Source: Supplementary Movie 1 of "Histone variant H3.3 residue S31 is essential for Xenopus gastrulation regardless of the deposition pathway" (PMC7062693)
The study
The authors reduce the histone variant H3.3 in Xenopus laevis embryos with a morpholino (which blocks translation of the embryo's own H3.3 mRNA), supply normal or mutated histone mRNAs, and follow early development. They ask whether H3.3's role depends on how it is put into chromatin or on its own sequence.

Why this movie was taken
It is part of the basic description of H3.3 depletion and add-back. Three whole embryos are filmed side by side under a low-magnification stereomicroscope during gastrulation; there is no fluorescent marker. Injections were made at the two-cell stage. Left: mRNA for HA-tagged wild-type H3.3 (eH3.3 WT) only. Middle: 4.6 ng of morpholino against H3.3 only. Right: morpholino plus eH3.3 WT mRNA. The eH3.3 mRNA has mismatches to the morpholino sequence. Part of another embryo at the bottom edge is not described. The file has 200 frames; no clock or scale bar is printed, and the frame interval is not stated.

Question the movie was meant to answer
How does each of the three embryos develop over the filmed period, and do the treatments differ?

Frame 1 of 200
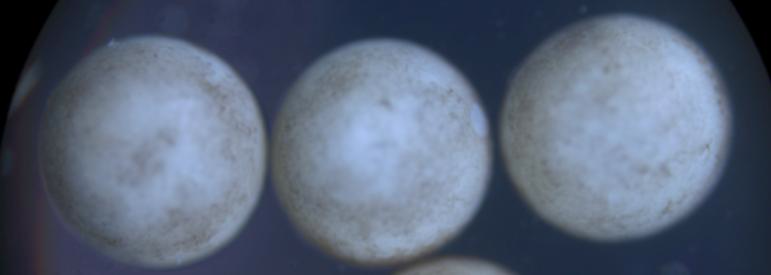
Each of these *Xenopus* embryos is a ball of thousands of cells about to turn itself inside out. Large, yolky vegetal cells will become endoderm, a marginal ring around them mesoderm, and the pigmented animal cap ectoderm. In normal gastrulation, bottle cells constrict their apices on the dorsal side and concentrate pigment into a dark blastopore lip. Mesoderm then rolls inward over that lip, which spreads into a ring, while convergent extension and ectodermal epiboly close it around a shrinking yolk plug.

The movie probes whether these movements need H3.3, the histone variant deposited independently of DNA replication, often at active genes. The middle embryo cannot translate its own H3.3 mRNA efficiently, though maternal protein may persist; the right one also receives morpholino-resistant H3.3, and the left one receives that mRNA alone.

All three embryos are still round and intact, and no treatment difference is evident. Pale, yolk-rich cells fill most of each visible face, with speckled pigment toward the rim, so we are probably looking at the vegetal side. I see no definite blastopore ring; the short dark streaks near the right embryo's margin could be early bottle-cell pigment or just mottling. This fits late blastula or the very onset of gastrulation.

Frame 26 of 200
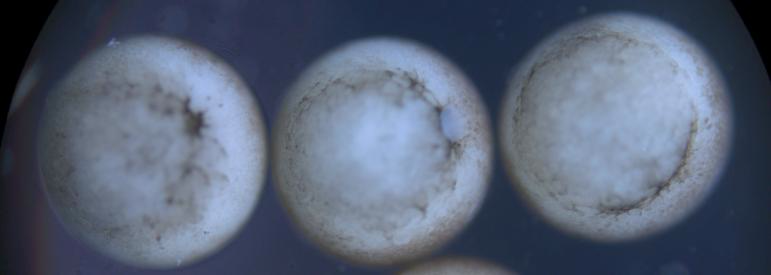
All three embryos have started gastrulating, so the morpholino has not blocked its onset. Cells at the vegetal-marginal boundary gather their pigment into dark foci, as expected when bottle cells constrict their apices by actomyosin contraction. This confirms that we are viewing the vegetal side, and the right embryo's early streaks now look like forming lip, since they grew into a continuous crescent.

Pigmented boundaries now extend well around the yolky cells in the middle and right embryos. The left embryo's scattered pigment instead condensed into a compact cluster with radiating streaks, leaving its lip patchier. Behind each lip, pale marginal tissue advances vegetally; a pale body on the middle embryo's surface, perhaps an extruded cell, travels with it. Epiboly and probably mesoderm involution underlie this, though internal movements are hidden.

The lips differ in shape, but tilt and individual variation could explain that. Persisting maternal H3.3 may support these first steps in the depleted embryo, or they may need little of it.

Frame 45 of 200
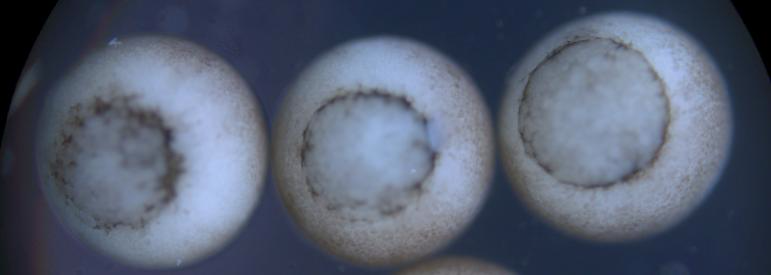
All three embryos are now closing a ring-shaped blastopore over the yolky endoderm, and the H3.3-depleted embryo keeps pace. The exposed yolk cells shrink steadily in each embryo as the surrounding tissue spreads vegetally, and speckled, more animal cells follow into view in the middle and right embryos. Epiboly would produce this spread, while mesoderm involution and convergent thickening or extension probably tighten the ring from inside.

The left embryo's patchy lip was a passing stage: its dark cluster and radiating streaks were drawn together into a broad, ragged band as bottle cells probably continued constricting. In the left and right embryos the lip advances further from one side, where pigment concentrated first, as expected if that side is dorsal. The middle embryo's ring remains broken along one stretch, perhaps its later-forming ventral lip. The right embryo's ring is cleaner and somewhat wider, but tilt and small timing differences could explain that, so there is still no clear treatment effect.

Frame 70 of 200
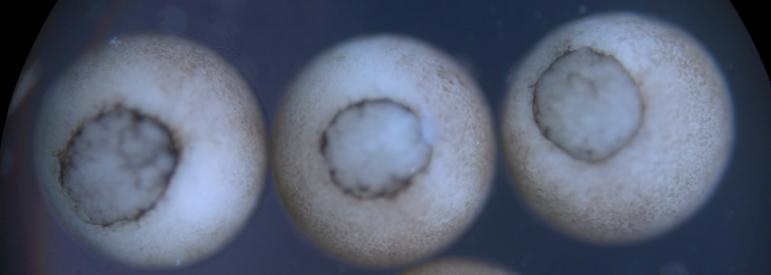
The mesoderm and ectoderm keep closing over the yolky endoderm in all three embryos, each now with a nearly complete, sharply bounded blastopore around its yolk plug. The right embryo closes fastest: its plug loses about a quarter of its diameter, going from the widest to about the size of the middle one. Its rim advances mostly from one side, where the dark line thins, probably because bottle cells are being carried inside as deeper tissue rolls in behind them.

The middle, H3.3-depleted embryo shrinks its plug by about a fifth and fills in the broken stretch of its lip, consistent with the late ventral lip suggested earlier. The left embryo closes least; its ragged pigment band instead tightens into a narrow line, while pigmented creases persist between yolk cells.

The slowest closure is thus not in the depleted embryo. Gastrulation still tolerates the morpholino, perhaps on maternal H3.3, and tilt or individual timing could explain the differences.

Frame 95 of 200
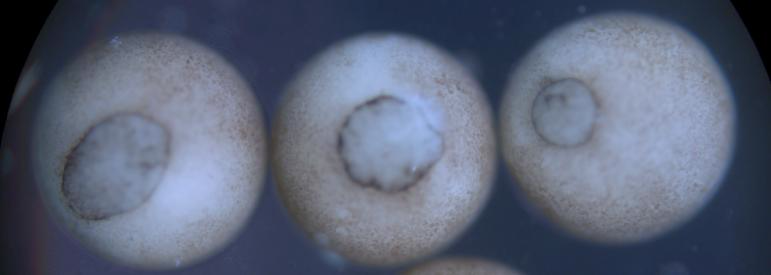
The H3.3-depleted embryo now falls behind: its plug loses only about 5% of its diameter, nearly all of it before frame 80, while both embryos given H3.3 mRNA keep closing. This is the first difference that matches treatment. The right embryo's lip contracts steadily and symmetrically, cutting its plug diameter by about 40%. The left embryo, slowest before, loses the dark pigment from one stretch of its lip quite abruptly, then from most of the rest; its rim smooths and the plug narrows to an oval, as expected if bottle cells are carried inside and mesoderm involutes behind them.

In the middle embryo most of the rim stays dark and beaded, suggesting that bottle cells remain at the surface and involution or convergence is failing. The ring also breaks: next to the pale body, which has lain against the lip since it formed and now spreads, the pigment line thins and then disappears. From about frame 80 pale swellings push through the pigmented ectoderm on a different flank, and pale material collects just outside it, so the surface layer is losing integrity too. Other work reports an open blastopore and late-gastrulation defects after H3.3 loss in Xenopus [PMC10563256]. Maternal H3.3 may be running short as cells divide, but the pale body could mark a local injury that weakens the lip, and one embryo per treatment cannot exclude individual delay.

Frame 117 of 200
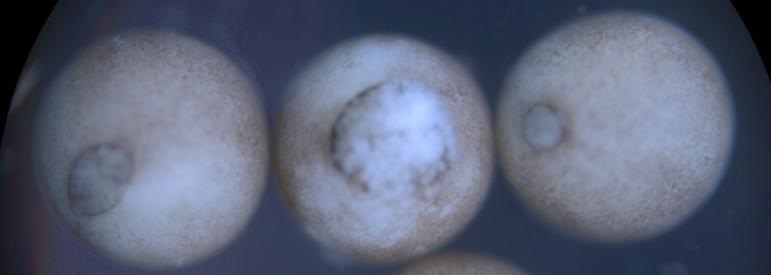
The H3.3-depleted embryo stops merely lagging and begins to fail: its blastopore reopens and its tissue loses integrity, while both embryos given H3.3 mRNA keep closing. Whitening starts where the lip had already broken beside the pale body, then a second stretch of rim, more than a third of the way round, gapes. The beaded lip breaks into scattered pigmented fragments, staying continuous mainly along the side away from the first break, and the exposed area becomes roughly a quarter wider. In the surrounding ectoderm the pale swellings enlarge and merge up to the gaping rim, replacing its speckled pigment over a broad sector.

Cells are probably losing adhesion, swelling or dying in both layers, so the ring can no longer hold tension against the yolk mass; apoptosis or lysis cannot be told apart here. This makes simple delay unlikely.

The left and right embryos each lose about a third of their plug diameter, with smooth rims and intact ectoderm. The right embryo's continued closure suggests that resistant H3.3 rescues the defect, arguing against a purely off-target morpholino effect, though with one embryo per condition.

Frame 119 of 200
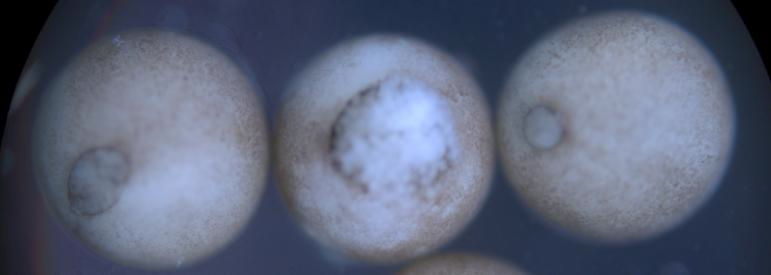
The H3.3-depleted embryo keeps deteriorating over this short interval, but mainly within its exposed yolk cells rather than by further gaping. The whitening advances across the plug toward the one stretch of lip that is still continuous, narrowing the greyer strip of yolk cells beside it. That lip and the pigmented fragments opposite barely move. Whitening without measurable widening suggests that the yolk cells themselves are changing, probably swelling, loosening from one another or dying, and are not just being uncovered as the ring slackens. The embryo's outline stays round, so it has not broken open as a whole.

The left embryo's plug narrows very slightly, while the right embryo's small, smooth-rimmed plug is almost unchanged. Both keep intact ectoderm with no similar whitening, so the damage remains confined to the embryo without added H3.3.

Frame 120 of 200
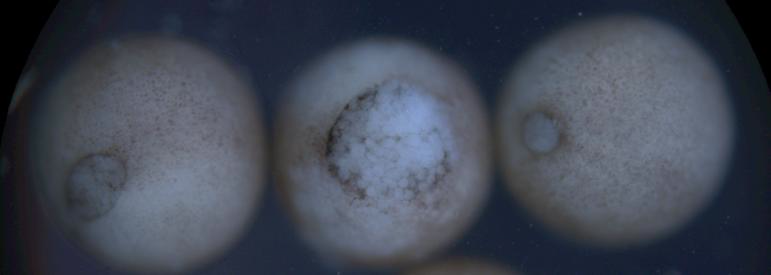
None of the embryos visibly advances over this single-frame step: the two blastopores in the embryos given H3.3 mRNA and the wide-open one in the depleted embryo keep their sizes. Refocusing and dimmer exposure account for most of the apparent change, but they show the depleted embryo's tissue better.

Its exposed endoderm is still a sheet of discrete, rounded yolk cells with pigment along many of their borders, so these cells have not broken down wholesale into a yolky mass. The lip persists as a dark, beaded arc on one side, probably bottle cells still at the surface, while the other side has only broken clusters. This fits a ring that cannot close better than widespread lysis, though loosened adhesion or some dying cells remain possible.

The exposed yolk cells remain paler, relative to the intact ectoderm of the right embryo, than they were while the ring was still whole. Their whitening is therefore a real change in the tissue, not a product of brightness or blur. In the left and right embryos, finely speckled ectoderm remains continuous up to smooth lips.

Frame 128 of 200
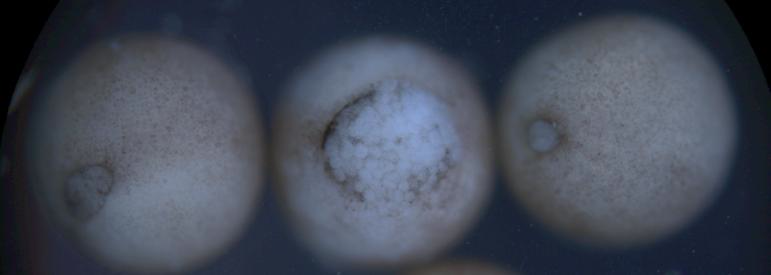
The yolk cells of the H3.3-depleted embryo are rounding up and paling closer to its remaining lip, while its blastopore still does not close. The greyer strip inside that lip shrinks steadily as plump, pale cells replace it, leaving only a fringe of pigment-flecked cells along the lip's inner edge, and the lip thins to a narrow dark arc. Lighting and focus stay fairly constant here, so this paling is real. The cells are probably loosening from one another, swelling or bulging outward as their pigmented surface layer thins or is pulled aside. Early cell death could look the same, but most cells keep distinct outlines, so mass lysis remains unlikely.

Both embryos given H3.3 mRNA keep closing, their plugs losing roughly a fifth of their diameter. The right embryo's stays round, as if the ring pulls evenly, whereas the left's becomes a lopsided oval. Closure thus continues with added H3.3, strengthening the case for rescue, still from one embryo per treatment.

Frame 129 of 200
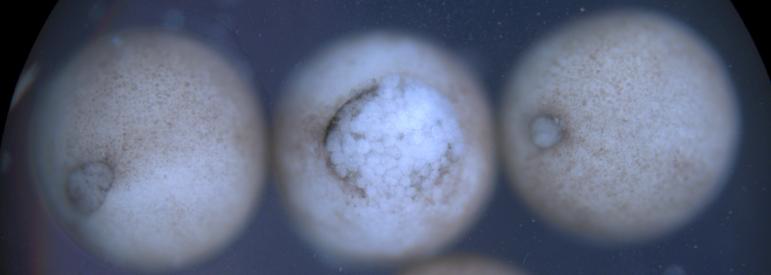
None of the embryos makes visible progress over this single-frame step. The H3.3-depleted embryo's blastopore stays wide open, and the small yolk plugs of the two embryos given H3.3 mRNA keep their size and shape. All three embryos shift slightly together and the exposure brightens, so the yolk cells' paler look here is not new whitening.

The brighter view does clarify the state of the depleted embryo. Its exposed endoderm is a cobblestone of plump cells with distinct borders, and the same pigment patches remain among them and along the broken side of the rim. The cells have therefore kept their positions and outlines, which fits rounding or loosened contact better than lysis, though early death cannot be excluded. Pigment-flecked cells still line part of the inner edge of the remaining lip, and that arc is probably still bottle cells held at the surface.

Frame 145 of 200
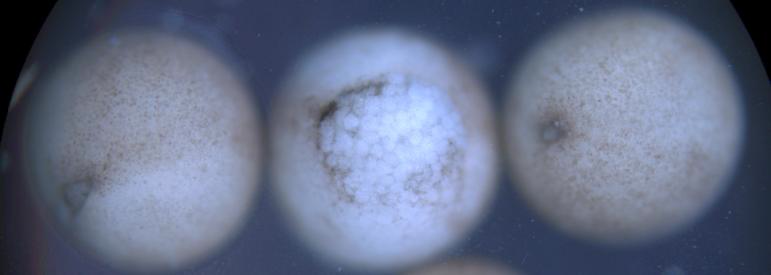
The two embryos given H3.3 mRNA are bringing their blastopores close to complete closure, while the H3.3-depleted embryo's ring loses more of its organisation. The right embryo's plug shrinks steadily to nearly half its diameter, becoming a small pit surrounded by concentrated pigment. The left embryo's plug narrows by a similar amount into a small triangle, so its ring probably pulls unevenly but still closes.

In the depleted embryo, the exposed endoderm broadens slightly. Its lip stays dark along one segment but thins elsewhere into a beaded line, with plump yolk cells bulging against it. The pigment patches on the broken side loosen into a finer lacework between cells. Bottle cells are probably relaxing or being pulled apart; in normal embryos they respread only after moving inside. Failed involution and convergence could leave the yolk mass pushing outward. The failure is not limited to the blastopore: the ectoderm around it pales on several flanks under steady lighting, while the left embryo's ectoderm does not, so the pigmented surface layer is probably thinning, swelling or breaking up. The yolk cells still keep distinct outlines, arguing against mass lysis, though dying cells remain possible.

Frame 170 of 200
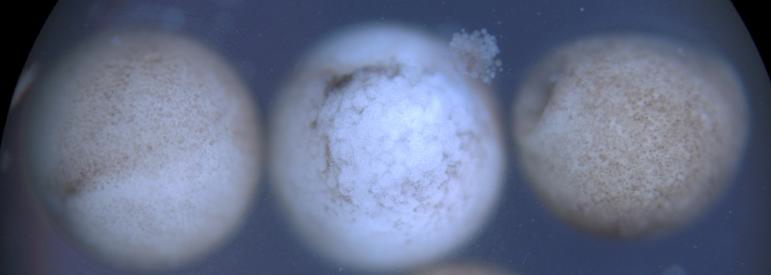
The left and right embryos, both given H3.3 mRNA, finish closing their blastopores, while the depleted embryo remains open and deteriorates. Early in the interval the right embryo's pit seals into a dark dimple, and the left's triangle collapses into a short pigmented slit. A faint pigmented line then runs from the right embryo's dimple straight across its surface. The embryo flattens and turns, most abruptly around frame 161, carrying its blastopore toward the edge, bringing more pigmented ectoderm into view and showing the line in profile as a step at its margin. In the uninjected embryos of this study's other film a similar line leads from the closed blastopore along the dorsal side, so it is probably the midline or edge of a forming neural plate, and the embryo appears to be entering neurulation. The turn may reflect a shifting centre of gravity as the archenteron expands.

In the depleted embryo, the lip persists only as a dark arc and broken line, while the pigment on the other side scatters outward. The central yolk cells lose their distinct outlines, partly through glare but perhaps also through breakdown. A clump of rounded cells comes into focus beside its flank within a single frame, then loosens. An unfocused haze has lain there since about frame 90, so shedding probably began well before and the clump only drifted into focus. Loose cells strengthen the case for failing adhesion or death.

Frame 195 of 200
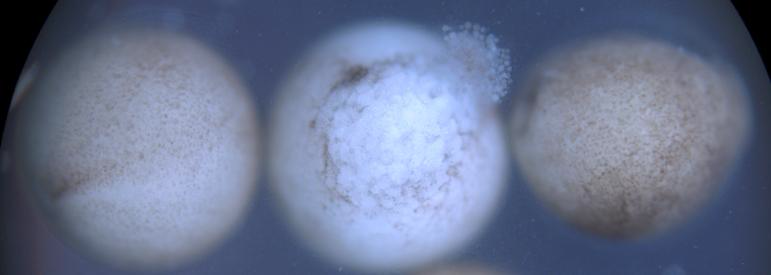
The H3.3-depleted embryo keeps losing cells, while both embryos given H3.3 mRNA stay intact with closed blastopores. The clump beside the depleted embryo's flank spreads gradually into a looser fan of separate, rounded cells and extends further along its surface. Cells are probably still detaching, although those already shed could simply be drifting apart; either way, adhesion has failed locally.

Its blastopore remains about as wide as before, and the dark arc of lip breaks down into a smudged patch and thin strands, as if the remaining bottle cells no longer hold together as a ring. Faint outlines persist among the central yolk cells, so glare explains more of their earlier blurring than breakdown does.

The right embryo keeps turning slowly, bringing darker, more animal ectoderm into view as its groove narrows near the edge. Its outline becomes more angular, perhaps from early axis elongation, though the turn could also produce this. The left embryo's pigmented slit shifts slightly edgeward, probably through a smaller turn.

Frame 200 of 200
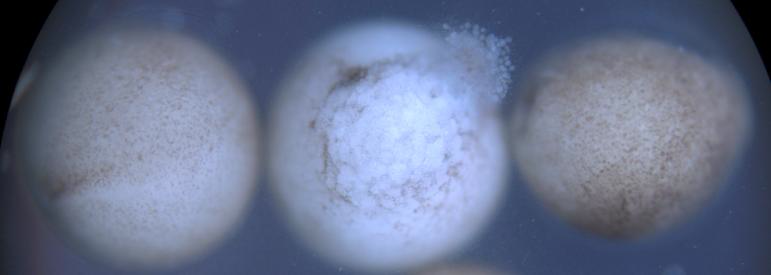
The H3.3-depleted embryo no longer changes measurably over these last frames: it remains stuck with its blastopore open and its lip in fragments. Many of its exposed yolk cells still show rounded, cobblestone outlines, so loss of ring organisation and local adhesion still fits better than mass lysis. The fan of loose cells at its flank keeps nearly the same extent, so shedding is slow or has paused. The right embryo is still turning: its pigmented ectoderm moves by about 2% of the embryo's width, about as fast as just before. The left embryo's slit stays closed.

Overall, all three embryos began gastrulation, but only the two given H3.3 mRNA finished closing. Added H3.3 alone did not prevent closure, and resistant H3.3 appears to have restored it in the depleted background. This fits a need for H3.3 in late gastrulation rather than at its onset, perhaps once maternal protein runs low. The movie cannot show whether gene expression, chromatin, cell survival or a local injury fails first, and each treatment is represented by one embryo.

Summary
Gastrulation in *Xenopus* encloses the yolky endoderm: bottle cells mark the blastopore lip, mesoderm rolls inward, and convergence with epiboly tightens the ring. Only surface movements are visible here, and times are frame numbers because the interval is unknown.

All three embryos began as intact balls seen from the vegetal side (frame 1), formed pigmented lips by frame 26 and had nearly complete rings by frame 70, with yolk plugs about half the embryo's diameter. The H3.3-depleted embryo kept pace until then. Its closure almost stalled by frame 80. The lip broke beside a pale body by about frame 92, while pale swellings appeared in the ectoderm elsewhere. By frame 117 the ring had reopened by roughly a quarter and fragmented. Its yolk cells became a plump cobblestone and the surrounding ectoderm paled (frames 120–145). Loose cells were sharp at its flank from frame 163, where an unfocused haze had lain since about frame 90.

Both embryos given H3.3 mRNA kept closing. The right had a small pit and the left a triangle at frame 145, and both were closed by frame 170. The right then turned, showed a line running from its closed blastopore and probably entered neurulation. Maternal H3.3 may have carried the depleted embryo through early closure.

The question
The three embryos do differ. Wild-type H3.3 mRNA alone allowed gastrulation to finish, although the left embryo closed later and less evenly than the right. The morpholino alone allowed lip formation and early closure, then led to arrest, reopening and cell loss. Morpholino plus resistant mRNA restored closure, which argues against a purely off-target effect. Frame 70 shows similar progress; frames 80–120 the divergence; frames 145–200 the outcomes.

The movie answers clearly for these embryos, but only partly for the treatments: each is represented by one embryo, with no uninjected control beside them. The study's other film helps. Its two uninjected embryos close and form a dorsal midline. Its two embryos given the same 4.6 ng morpholino dose close later, to small plugs, and only then whiten and shed material; at the highest dose both stay wide open. That supports a dose-dependent defect, but makes the depleted embryo here a severe example of its dose. Neither film shows the molecular cause, or whether H3.3's deposition route or its sequence matters.

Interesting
1. The depleted blastopore reopens rather than just stalling. The ring may lose tension against the yolk mass, through failed convergence or loosened adhesion. The reopening is clear, its cause a guess. Laser-cutting the lip and imaging actomyosin and cadherin would test it.

2. Failure starts locally. The pale body on the depleted embryo at frame 1 lies against the lip by frame 26, on the side where pigment first gathered, and the lip breaks beside it; the lip on the far side lasts longest. A pre-existing injury or leakage from injection may have weakened that sector: most morpholino-injected embryos in the other film also carry extruded material, and the uninjected ones do not. The ectodermal swellings arise on another flank, so injury there cannot explain everything. Replicates and a co-injected lineage tracer would test it.

3. Ectoderm fails as well as endoderm. Pale patches break through the pigmented layer from about frame 80, before the ring reopens, while exposed yolk cells later round up but mostly keep their outlines. This could mean lost adhesion or cell health throughout the embryo, with the open blastopore as one consequence. The patches are clear, their cause is not. TUNEL or caspase staining, a membrane-integrity dye and cell-dissociation assays at the stall and after reopening would separate these possibilities.

